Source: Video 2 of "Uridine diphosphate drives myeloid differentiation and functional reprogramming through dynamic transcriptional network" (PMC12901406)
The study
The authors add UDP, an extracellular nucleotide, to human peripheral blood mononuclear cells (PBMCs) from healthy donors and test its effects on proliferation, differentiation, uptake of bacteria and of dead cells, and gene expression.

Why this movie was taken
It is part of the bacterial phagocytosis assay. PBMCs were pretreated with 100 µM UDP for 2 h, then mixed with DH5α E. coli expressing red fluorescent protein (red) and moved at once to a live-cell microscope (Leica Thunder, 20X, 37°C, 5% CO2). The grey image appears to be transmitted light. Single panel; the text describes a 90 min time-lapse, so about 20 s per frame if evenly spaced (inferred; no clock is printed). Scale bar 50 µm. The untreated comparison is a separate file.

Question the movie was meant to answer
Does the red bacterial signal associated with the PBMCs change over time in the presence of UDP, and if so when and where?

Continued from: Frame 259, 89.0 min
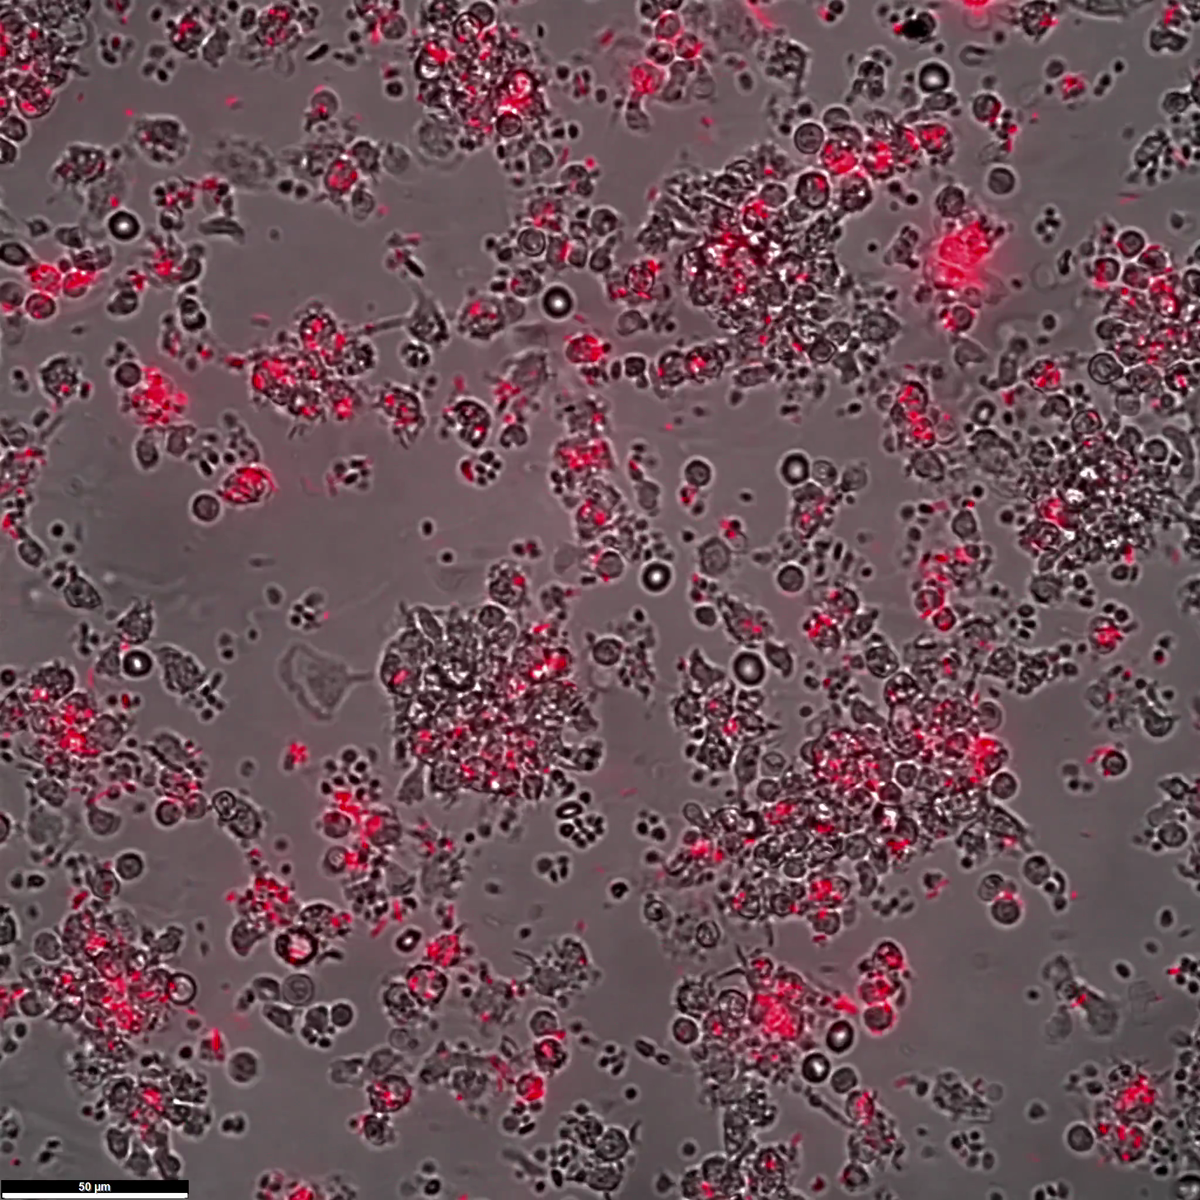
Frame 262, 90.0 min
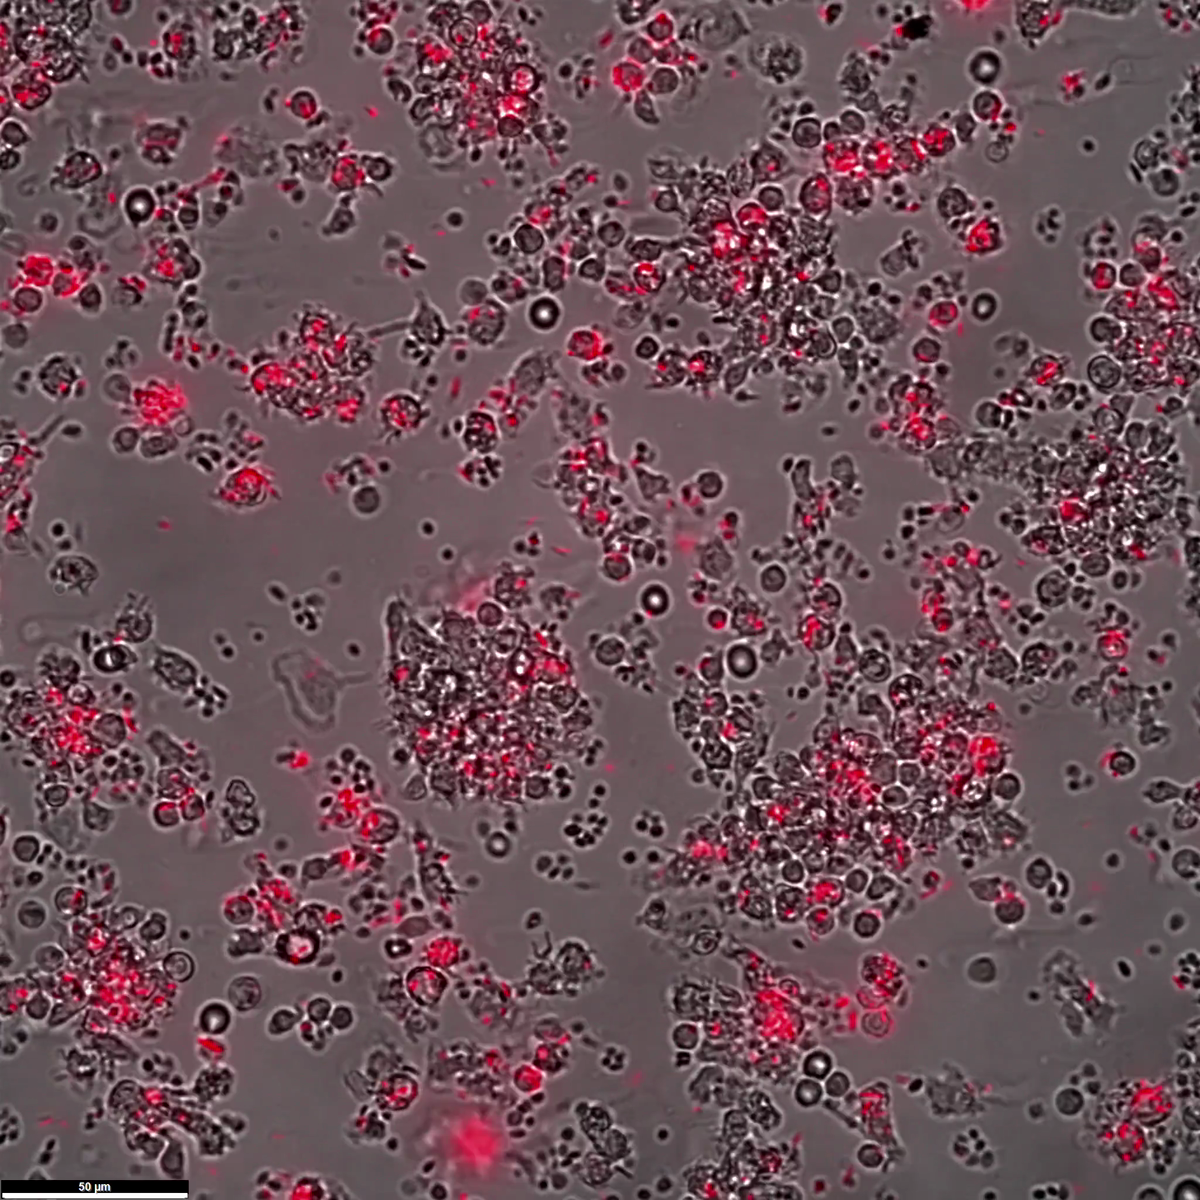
The cells finish by showing once more that firm contacts last while loose ones break. The RFP-rich clump between the merged upper and far-right aggregates stayed through 89.7 min but was gone by 90.0 min. Loss within about 20 s fits detachment and drift, not digestion or RFP quenching. Two sharply outlined RFP-positive cells remain; both stood there with their bacteria before the clump came, so they did not take their first load from it, and they kept theirs when it left.

The flat cell beside the central aggregate has let go: the tip of its process is free from 89.3 min, and the gap widens to roughly 3–5 µm by 90.0 min, as expected when a crawling cell releases its rear. The ruffled cell below the upper-left cluster holds its new RFP load within one outline.

The merged upper and lower-right aggregates keep their RFP, and a round cell below the upper one holds its spots within its outline, as stable binding or engulfment would predict. A new blurred RFP mass near the lower edge is probably another passing clump, so free cargo remains at 90 min. Engulfment is likely in places but unproven, and any UDP effect needs the untreated culture.

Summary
This blood culture contains mainly lymphocytes and probably monocytes, the cells expected to bind and engulf bacteria. At 0 min the cells were already aggregated and carried almost no RFP-expressing *E. coli*. RFP persisted on aggregates from about 7.6 min. Most early cargo was sparse and some left again, but by 34.1 min firm sites stood out, including the lower-right aggregate.

Between 35 and 63 min, small groups became heavily loaded, partly when already loaded cells or clumps joined them. Aggregates meanwhile merged, shed cells or lifted off: two joined at about 17 min, and loaded groups vanished within a frame or two at about 24, 33, 58 and 59 min. The large central aggregate gained RFP slowly throughout. From 63 min, load built up at more lasting sites, and several single cells held multiple spots within their outlines. Late on, the lower-right and merged upper aggregates loosened but kept RFP, so many bacteria are probably bound to or inside cells. Cell adhesion and drift therefore redistributed bacteria alongside capture.

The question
Yes: RFP associated with the cells rises over 90 min. RFP above the general haze covers about 0.2–0.4% of the field up to 11 min, 2.5% at 34 min, 5% at 60 min and 9% near the end. It is uneven: the far-right aggregate stays almost free until a patch settles at about 80.5 min.

The untreated file follows a similar course to 60 min (about 4%), then reaches 5% near the end. A UDP effect is therefore not evident in the first hour; the later gap is suggestive only. Each condition is one field, the untreated field has no such dense aggregates, one loaded group leaving it at 70 min removes over 1%, and focus differs. The haze rises almost equally in both, so it is not a UDP effect. Attached and engulfed bacteria look alike, and bacterial settling or growth could add to the rise.

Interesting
1. A ruffled cell below the upper-left cluster met a round, RFP-filled cell at about 83 min and shared one outline with it by 88.3 min. This may be engulfment of a loaded cell, or overlap. Confidence is moderate. Label membranes, take z-stacks, and use a pH-sensitive bacterial dye with an actin inhibitor.

2. Loading does not follow aggregate size. At 62.8 min, small groups are bright while the dense far-right aggregate is nearly RFP-free. Aggregates may differ in monocyte content or accessibility. I am confident of the pattern, unsure of the cause. Label CD14 and CD3, and compare intact with dissociated aggregates.

3. Tiny discs, probably platelets, lie in rosettes on the dish, some with RFP rods attached. They could bridge bacteria to leukocytes: *E. coli* aggregates platelets in human blood with help from complement C3b (PMC9797026). Their sharper look in later frames may be settling or focus, and untreated cells have many from the start, so UDP need not be involved. Confidence is low. Stain CD41 and annexin V, and repeat with platelet-depleted PBMCs.

